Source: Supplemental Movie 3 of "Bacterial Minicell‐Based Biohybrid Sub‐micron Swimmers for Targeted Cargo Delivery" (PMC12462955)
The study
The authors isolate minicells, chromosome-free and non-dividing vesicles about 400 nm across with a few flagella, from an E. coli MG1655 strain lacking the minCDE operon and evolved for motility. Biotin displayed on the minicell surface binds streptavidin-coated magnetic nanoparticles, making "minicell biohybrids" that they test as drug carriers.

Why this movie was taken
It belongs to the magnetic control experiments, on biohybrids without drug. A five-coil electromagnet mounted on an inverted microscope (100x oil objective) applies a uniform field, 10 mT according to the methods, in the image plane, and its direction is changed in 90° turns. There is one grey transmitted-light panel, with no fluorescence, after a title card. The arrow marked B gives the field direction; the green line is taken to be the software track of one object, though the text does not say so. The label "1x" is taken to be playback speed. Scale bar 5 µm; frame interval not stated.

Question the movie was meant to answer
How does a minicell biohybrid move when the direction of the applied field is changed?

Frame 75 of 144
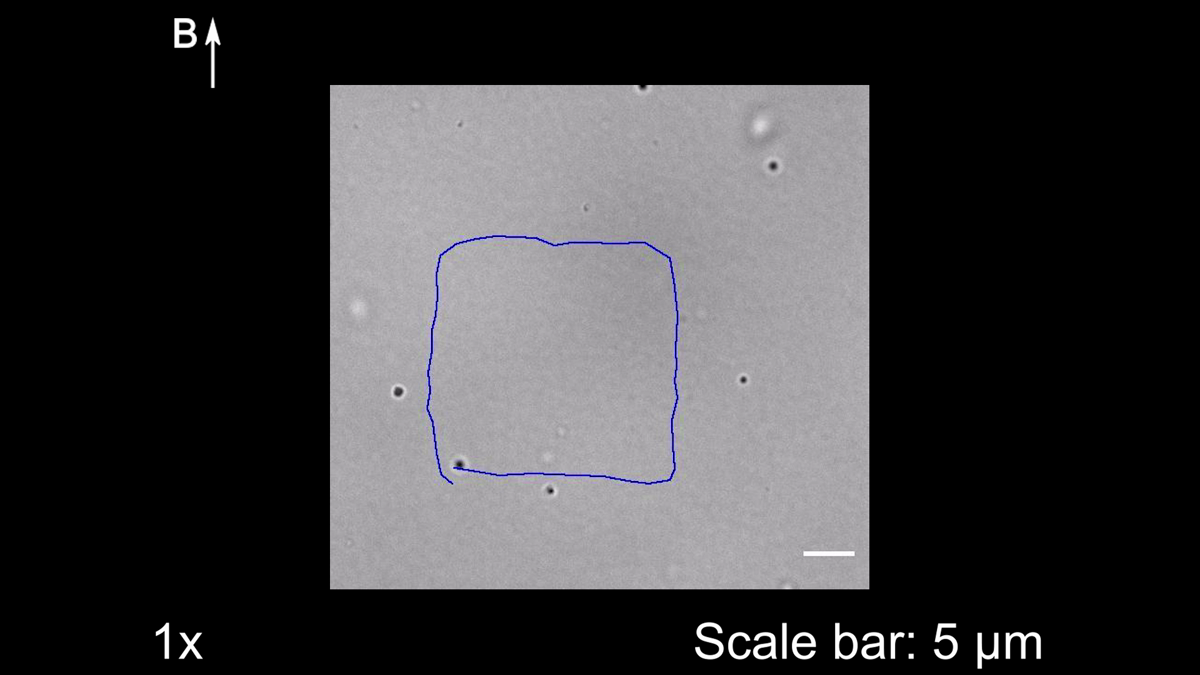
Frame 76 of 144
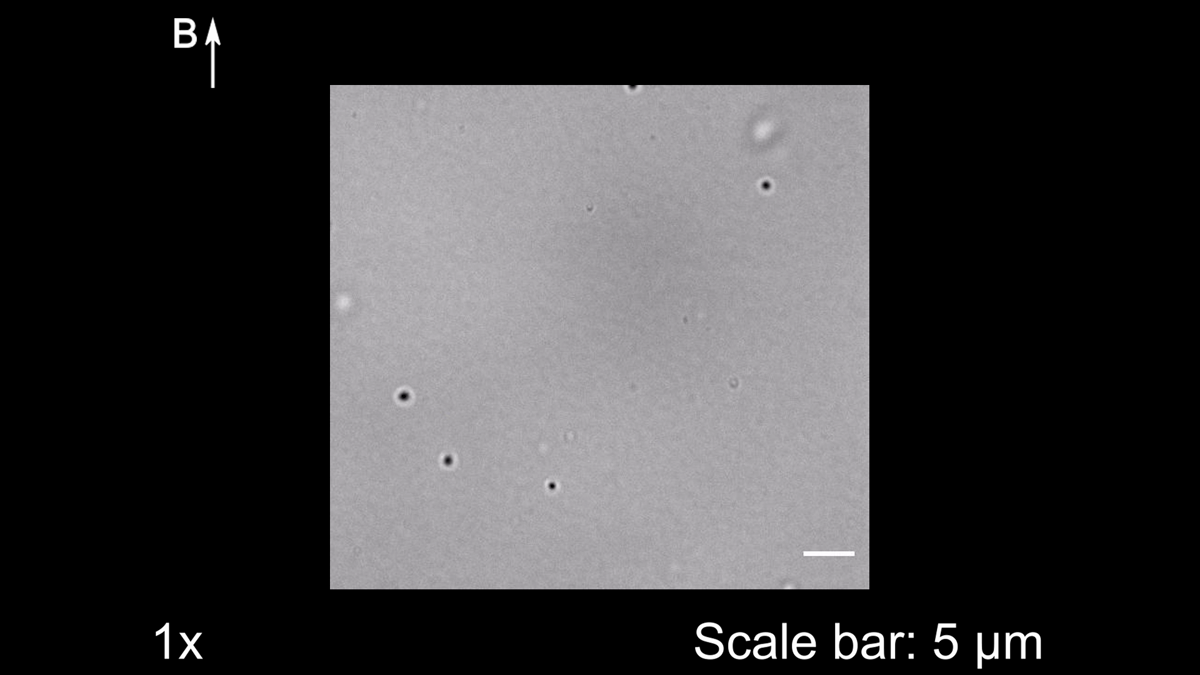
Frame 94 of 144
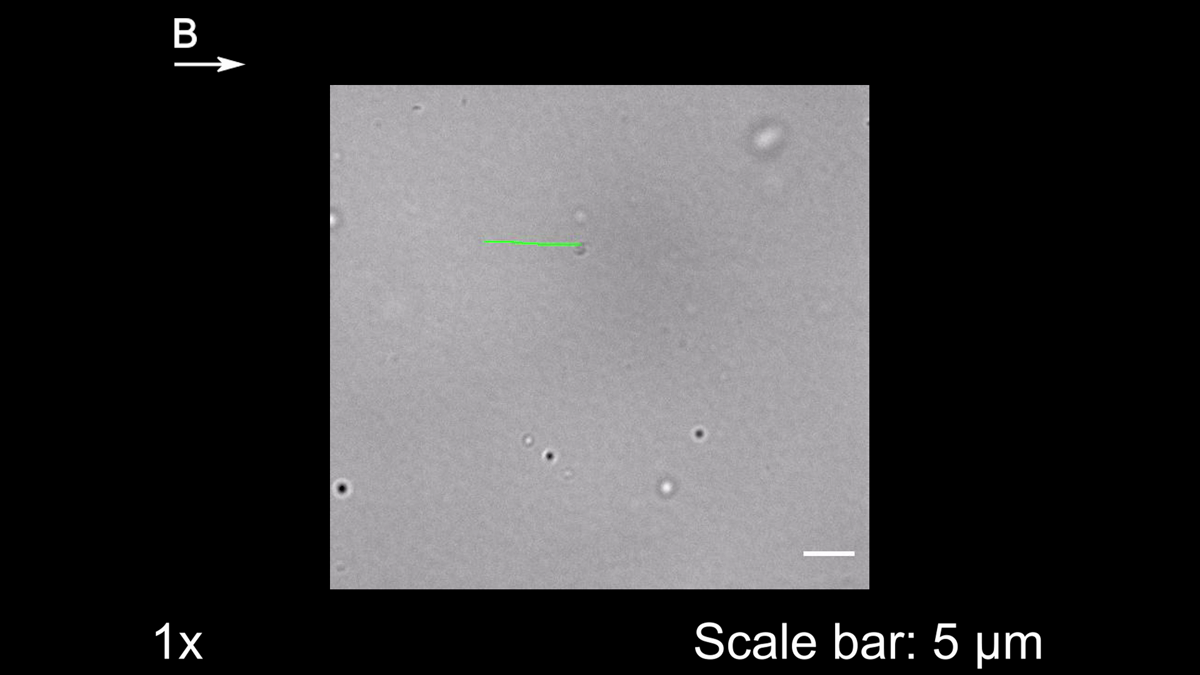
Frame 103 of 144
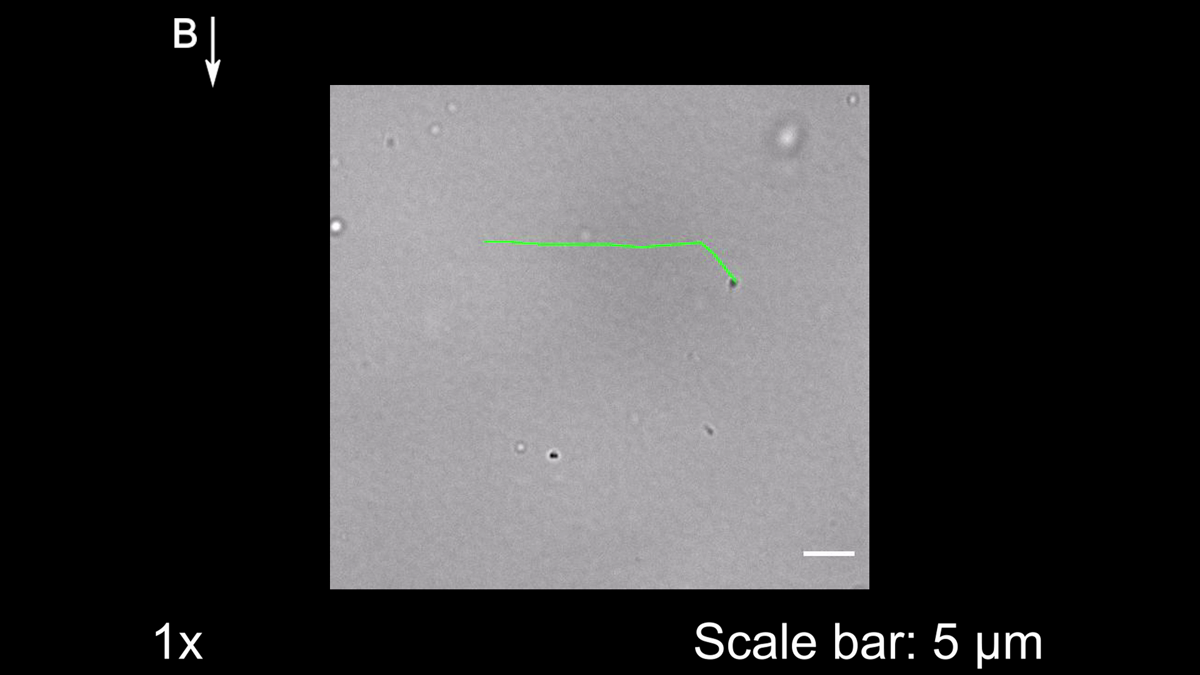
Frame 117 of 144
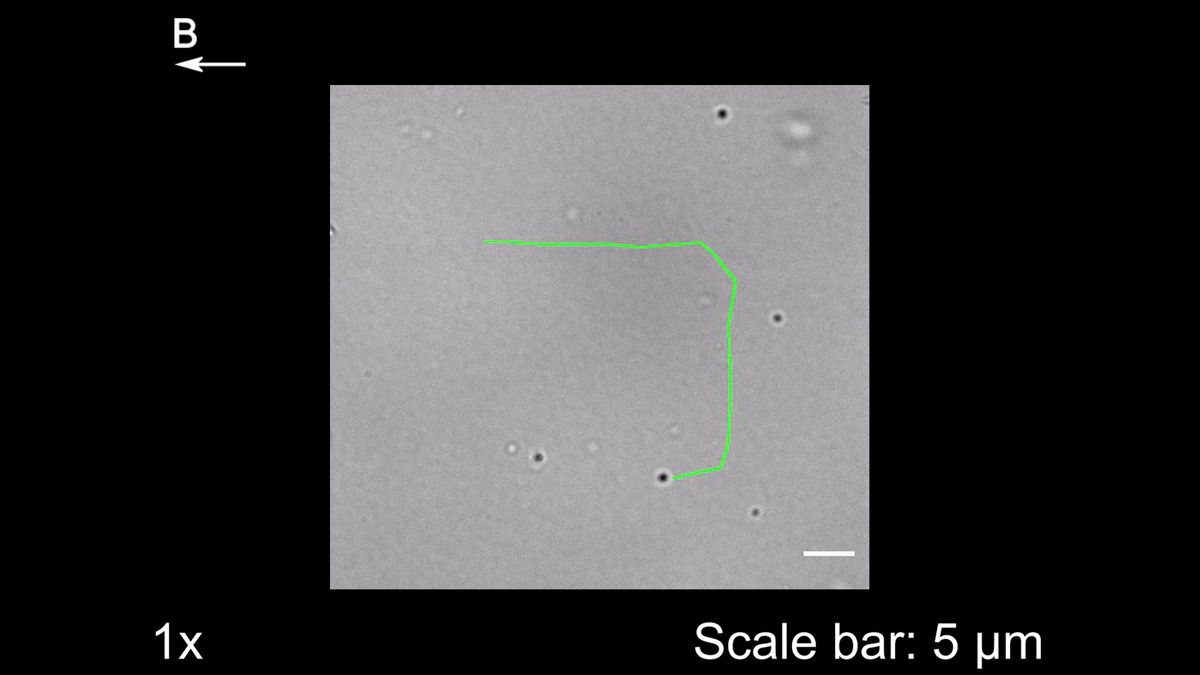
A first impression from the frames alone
A repeatedly reversing neighbour may keep its moment fixed in the body while its swimming direction flips. Followed by continuity, this body turns back near frames 77, 84, 97 and 118, so alternate runs may be opposite motor modes. From frames 97 to about 115, under mostly one field, its heading curves slowly until it opposes the field. After the reversal near 118 it curves the opposite way relative to the field, from across it toward it, then follows the field's next turn over more than 20 frames. A single weak moment that points backward in one mode and forward in the other would explain both curves. My notes called it weakly magnetic and did not link the modes. If right, heading relative to the field is set by motor state as well as particle placement. The run of frames 88-97 and the few frames just before 118 do not fit cleanly.

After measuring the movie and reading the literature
One reversing minicell bends by swim mode
One unsteered minicell backs up four times and, in the three runs long enough to show it, bends clockwise when swimming fast and anticlockwise when slow, which fits the known effect of a flagellum near glass better than a simple magnet fixed along its body, although neither cause was tested directly.

Untested parts first. Motor state and height above the glass cannot be seen. The deciding control, a field-free body reversing between two long runs, was searched for in S1, S2 and S5 and not found; S4 was not analysed. Everything about alternating curvature rests on 1 body in 1 movie.

What is seen: an untracked neighbour, followed through frames 66-144, is one body and not two swapped. It turns back 4 of 4 times by 138-178°, and all three odd runs are faster than both even runs. It curves significantly in 3 of 5 runs: clockwise in 84-97 and 118-144, anticlockwise in 97-117. The first reader's geometry is right.

What is inferred: the reader proposed a weak moment fixed in the body, forward in one mode and backward in the other. It has the predicted sign in 2 of the 3 curved runs and the wrong sign in 84-97. Curvature that simply changes hand with mode has as many parameters, fits better by 114 AIC units, and predicts all 3 curved runs better when each is held out. Magnetic steering is detectable by the same fit: two steered stretches give torque constants of 0.8 and 1.6 per frame.

Several measurements go against my reading. Run 66-76 is straight, and flip-curvature loses there. Run 77-83 is uninformative. In 118-144 alone torque fits slightly better, and the combined fit gives curvature of the wrong hand. A moment at a free angle fits about as well overall. Other bodies under field, including steered ones, also bend clockwise because the field turns clockwise, so the last run is confounded. Without field, a clockwise bias is clear in 1 of 5 segments, bare minicells after differential centrifugation (30 against 6 of 57 runs, p=5e-6); S2, S5 and the other two S1 segments are not significant.

On balance I give surface curvature about 65%, an axial moment alone 8%, and an oblique or additional moment 17%. Curvature that flips with motor direction, with the clockwise mode faster, is established for H. pylori near glass. E. coli with few filaments can swim backward, and run-reverse swimmers with a fixed moment are already modelled. What is new is a single likely example in a minicell biohybrid.

The passages, Fig. 3 and Fig. S8 of the source paper do not report it. Labelled flagella, a known focal height and the field switched off would decide.

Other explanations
1. Weak moment along the axis, alone (the reader's reading), about 8%. For: predicted signs in 2 of 3 curved runs (97-117 -0.158±0.020; 118-144 +0.087±0.002), explains the straight run 66-76, better in 118-144 alone. Against: wrong sign in 84-97 (-0.395±0.084), where a straight line predicts better when held out (6.5 against 7.3 px); worse by 50 AIC units in 97-117 and 114 over all runs.
2. Body-fixed moment at an oblique angle, or a moment added to surface curvature, about 17%. For: free-angle moment AIC 453.6 against 460.6 for flip-curvature, one more parameter, about 45° off axis; curvature plus torque 458.8 (moment flips) or 447.7 (sign fixed to velocity). Against: in those combined fits the torque is negative, opposite to the reader's sign in the last run; on the last two runs alone free-angle (272.6) beats curvature alone (278.0) but is below the combined models (262.0 and 263.3). A body that rolls about its swimming axis should average out a transverse moment (inference). Not excluded; the displayed field turns clockwise, so steering and clockwise curvature are confounded.
3. Other causes of curved runs, including rotational diffusion or an obstacle, about 7%: not tested; the curvature is smooth in 97-117 and 118-144.
4. Two bodies exchanged, about 3%: excluded at 119-130 by separate tracks; very unlikely at 118-119.

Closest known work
Nearest: PMC7834020 (opened), H. pylori near glass: most turns near 180°, clockwise tracks always faster than anticlockwise, mean ratio about 1.6, n=116 cells. Same pattern as here (step-median ratio about 1.3, n=1). Left as new: only that one magnetic-particle-bearing E. coli minicell shows a similar pattern.
PMC7522084 (opened), E. coli K-12 ATCC10798: forward and backward swimming with turns near 150°, in cells with few filaments. Same reversals in E. coli; but forward and backward speeds there are nearly equal (8.7 and 9.1 µm/s), unlike here; no magnet or minicell.
PMC6941824 (opened): model of run-reverse swimmers with moment along the axis and velocity sign ±1. The reader's mechanism, in theory.
PMC12203475 (opened): motile E. coli minicells, runs and tumbles; no reversal in the passages read.
PMC9286503 (opened): magnetic E. coli biohybrids; nothing on reversal and moment in the passage returned.
PMC4438609 (abstract only): simulated E. coli circles near surfaces.

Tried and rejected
Body swap; splice; eight joint models; held-out runs.
Positive controls, a check: torque clearly wins with a bounded constant in 2 of 9 fits, both steered bodies (T3 38-62, k=1.62±0.19, rms 4.5 against 10.9 px; T13, k=0.80±0.04, 3.5 against 11.0). T3 62-91 and T20 also fit torque better but with runaway k. T8 and T19, mostly swimming against B (mean cos -0.81 and -0.69), fit constant clockwise turning better (6.2 against 9.3; 5.7 against 11.3), so backward moments are not shown. T16 fits both about equally (4.7 and 4.4) with a negative k although it goes mostly along B; T17 likewise (6.2 and 6.7). T5 turns weakly anticlockwise (+0.018±0.003). Steered bodies also give clockwise constant rates because the field turns clockwise, so clockwise bending under field is not evidence for either cause.
S2 reversals, a check: three flagged events (frames 49, 53, 50); frame 50 lies in a jittering cluster, and the other two, on one slow tangled stretch, are tentative. The stricter search in a check returned none. S5 in a check contains near-duplicate tracks and is not used.
The body at 34-48 (turn-back near frame 41) may be the same one; not counted. S4 could not be analysed: no calls remained.

